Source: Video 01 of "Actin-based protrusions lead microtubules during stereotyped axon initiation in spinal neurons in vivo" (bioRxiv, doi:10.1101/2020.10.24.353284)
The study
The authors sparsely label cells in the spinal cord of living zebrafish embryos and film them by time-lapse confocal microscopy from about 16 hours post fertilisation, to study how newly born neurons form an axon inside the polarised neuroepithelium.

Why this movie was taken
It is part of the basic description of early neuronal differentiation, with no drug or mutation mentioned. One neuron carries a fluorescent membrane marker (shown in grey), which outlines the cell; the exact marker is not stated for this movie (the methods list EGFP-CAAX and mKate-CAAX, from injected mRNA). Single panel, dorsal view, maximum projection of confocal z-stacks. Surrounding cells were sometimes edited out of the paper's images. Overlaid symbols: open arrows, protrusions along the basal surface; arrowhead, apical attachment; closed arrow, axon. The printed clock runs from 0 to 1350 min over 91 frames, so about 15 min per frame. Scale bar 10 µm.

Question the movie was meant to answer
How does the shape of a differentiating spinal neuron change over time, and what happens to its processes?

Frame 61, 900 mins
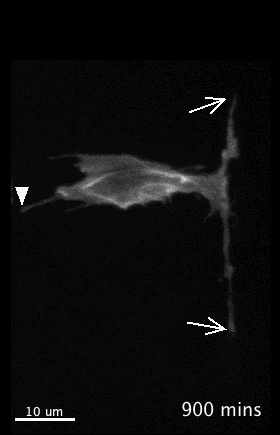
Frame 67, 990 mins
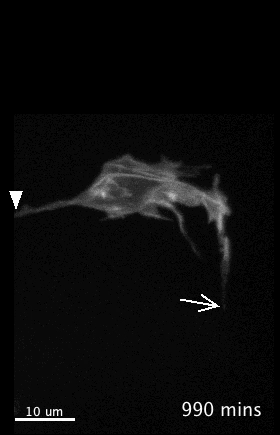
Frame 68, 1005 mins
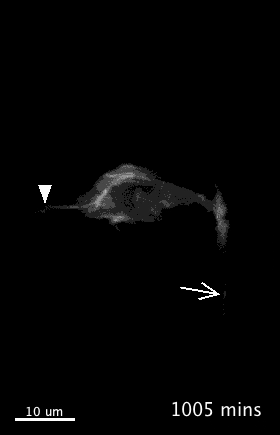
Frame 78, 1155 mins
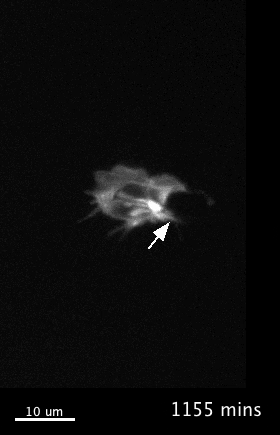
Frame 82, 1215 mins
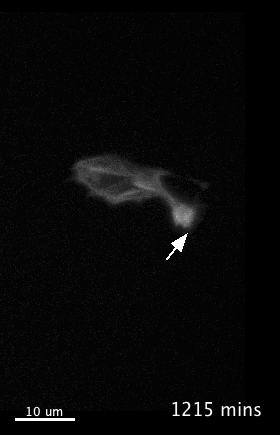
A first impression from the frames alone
The marked axon may come from a prong of the collapsing foot instead of an entirely new site. Seen: at 1080 min the collapsed foot already splays into at least two pointed prongs. At 1110 min the marked axon lies close to where the inner prong was, relative to the cell body, while the knobbed strand lies near the more lateral fragments. Inference: the foot may have split into a growing prong and an adhesive remnant. This qualifies my notes' wording that the axon grew from a new basal site. Established: axon inheritance from a pre-existing process and de novo budding are mechanistically different, so the distinction matters.

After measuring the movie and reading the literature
Foot prong disappears before the axon grows
In one filmed zebrafish spinal neuron, the shrinking foot briefly shows pointed prongs, but the prong near the future axon is gone in the next frame, so the axon is probably not a surviving piece of the foot, although it arises at about the same place.

A newborn spinal neuron first has a T shape, with two arms along the basal surface. It pulls these in and then grows an axon. The question was whether the axon in Video 01 is a surviving prong of the collapsing foot. The decisive test, tracing the prong in 3D at short intervals, cannot be run here. Everything below is one cell in projection at about 15 min per frame.

The starting observation is real. At 1080 min (frame 73) the shrinking foot shows an inner and a lateral caudal point. At 1110 min (frame 75) a marked process lies where the inner point was: the tips differ by 1.3 um relative to the knob of the thin basal strand, and 1.6 um by body centre. The knobbed strand does sit where the lateral fragments had been.

The first reader's stills omitted frame 74, where the axon arrow first appears. There the soma corner is nearly bare, with a 1.1 um stub. Signal along the expected prong path is 14.6 background SD at frame 73, 0.2 at frame 74 and 11.1 at frame 75. Letting position and angle vary gave 18.4, 0.1 and 14.2. The measure detects the thin processes on either side, noise is similar, and the arrow hardly covers the window. So in this 1 of 1 cell the prong withdrew, in projection, and a process then appeared nearby.

What followed is less clear. Caudal reach falls at frames 77 and 80 and rises at 81-82, but a bright patch stays near the marked corner from frame 76 and leads into the axon. That speaks for a lasting site, so I do not call the process at 75-80 unrelated to the axon.

The paper's figure of this cell agrees with a gap: the 19h53 panel, matching frame 78 by eye, has a rounded transverse inset without a long process, and the axon is arrowed at 20h38. The movie and figure clocks disagree, so intervals are unsafe.

The general question is answered in print for this cell type. The 2019 study reports outgrowth after full basal retraction in 27 of 31 cells, and axons never arising from an existing protrusion. What is left as new is the detail of one cell's foot splaying into short prongs.

It remains possible (about 10%) that a withdrawn prong leaves a local mark that biases the next protrusion; this cannot be separated from the known baso-ventral bias. None of five other movies opened follows a marked axon through foot collapse. I judge physical inheritance of the prong unlikely (about 7%) and the finding ordinary.

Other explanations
1. The inner foot prong persists and becomes the axon. For: positions at 73 and 75 agree; stub at 74. Against: no prong signal at 74, with visible controls on both sides; the 19h53 inset has no long process. About 0.07.

2. The prong withdraws but its root keeps a local mark, so the place is inherited. For: tip agreement, stub at 74, bright corner from 76. Against: repeated protrusion from one face is expected from the known baso-ventral bias; at 74 the brightest patch is at (-9.3,-3.0) um, not at the stub; no actin or adhesion marker. About 0.12.

3. Prong present at 74 but outside the stack or edited out. For: the authors sometimes edited images, and frame 68 looks processed. Against: frame 74 has ordinary noise and still shows the faint knob. About 0.03.

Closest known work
PMC6584357 (opened, passages), Hadjivasiliou 2019, the nearest: same cell type, 3D reconstructions; outgrowth almost always follows full basal retraction (27/31 cells), axons never differentiated from an existing protrusion; filopodial phase before axon formation (23/27). It answers the general question; 4/31 did not follow full retraction. Left as new here: only that one cell's foot splays into short prongs and that one of them vanishes in a single frame.

PMC9638849 (opened, passages), published version of the source: same Fig 1B times; nascent axon is a persistent, dilated protrusion; F-actin enriched baso-ventrally beforehand in 14/15 cells.

PMC3087191, PMC1636330 (not opened; openings): retinal ganglion cells, where axons emerge basally and Laminin contact with basal processes directs emergence; a different cell type, a lead only.

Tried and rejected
Tip comparison by knob alone agreed at 73 and 75 and would have favoured the first reader; adding frame 74 breaks continuity. Knob placement, thresholds (3-20 SD), search position and angle, arrow cover and noise were checked; the gap stayed. I dropped my first claim that the marked process at 75-80 is only a failed attempt, because a bright corner persists from 76. Entries contaminated by arrow residue were ignored. My first version named Video 06 as decoded; file09 is Video 07, now viewed.

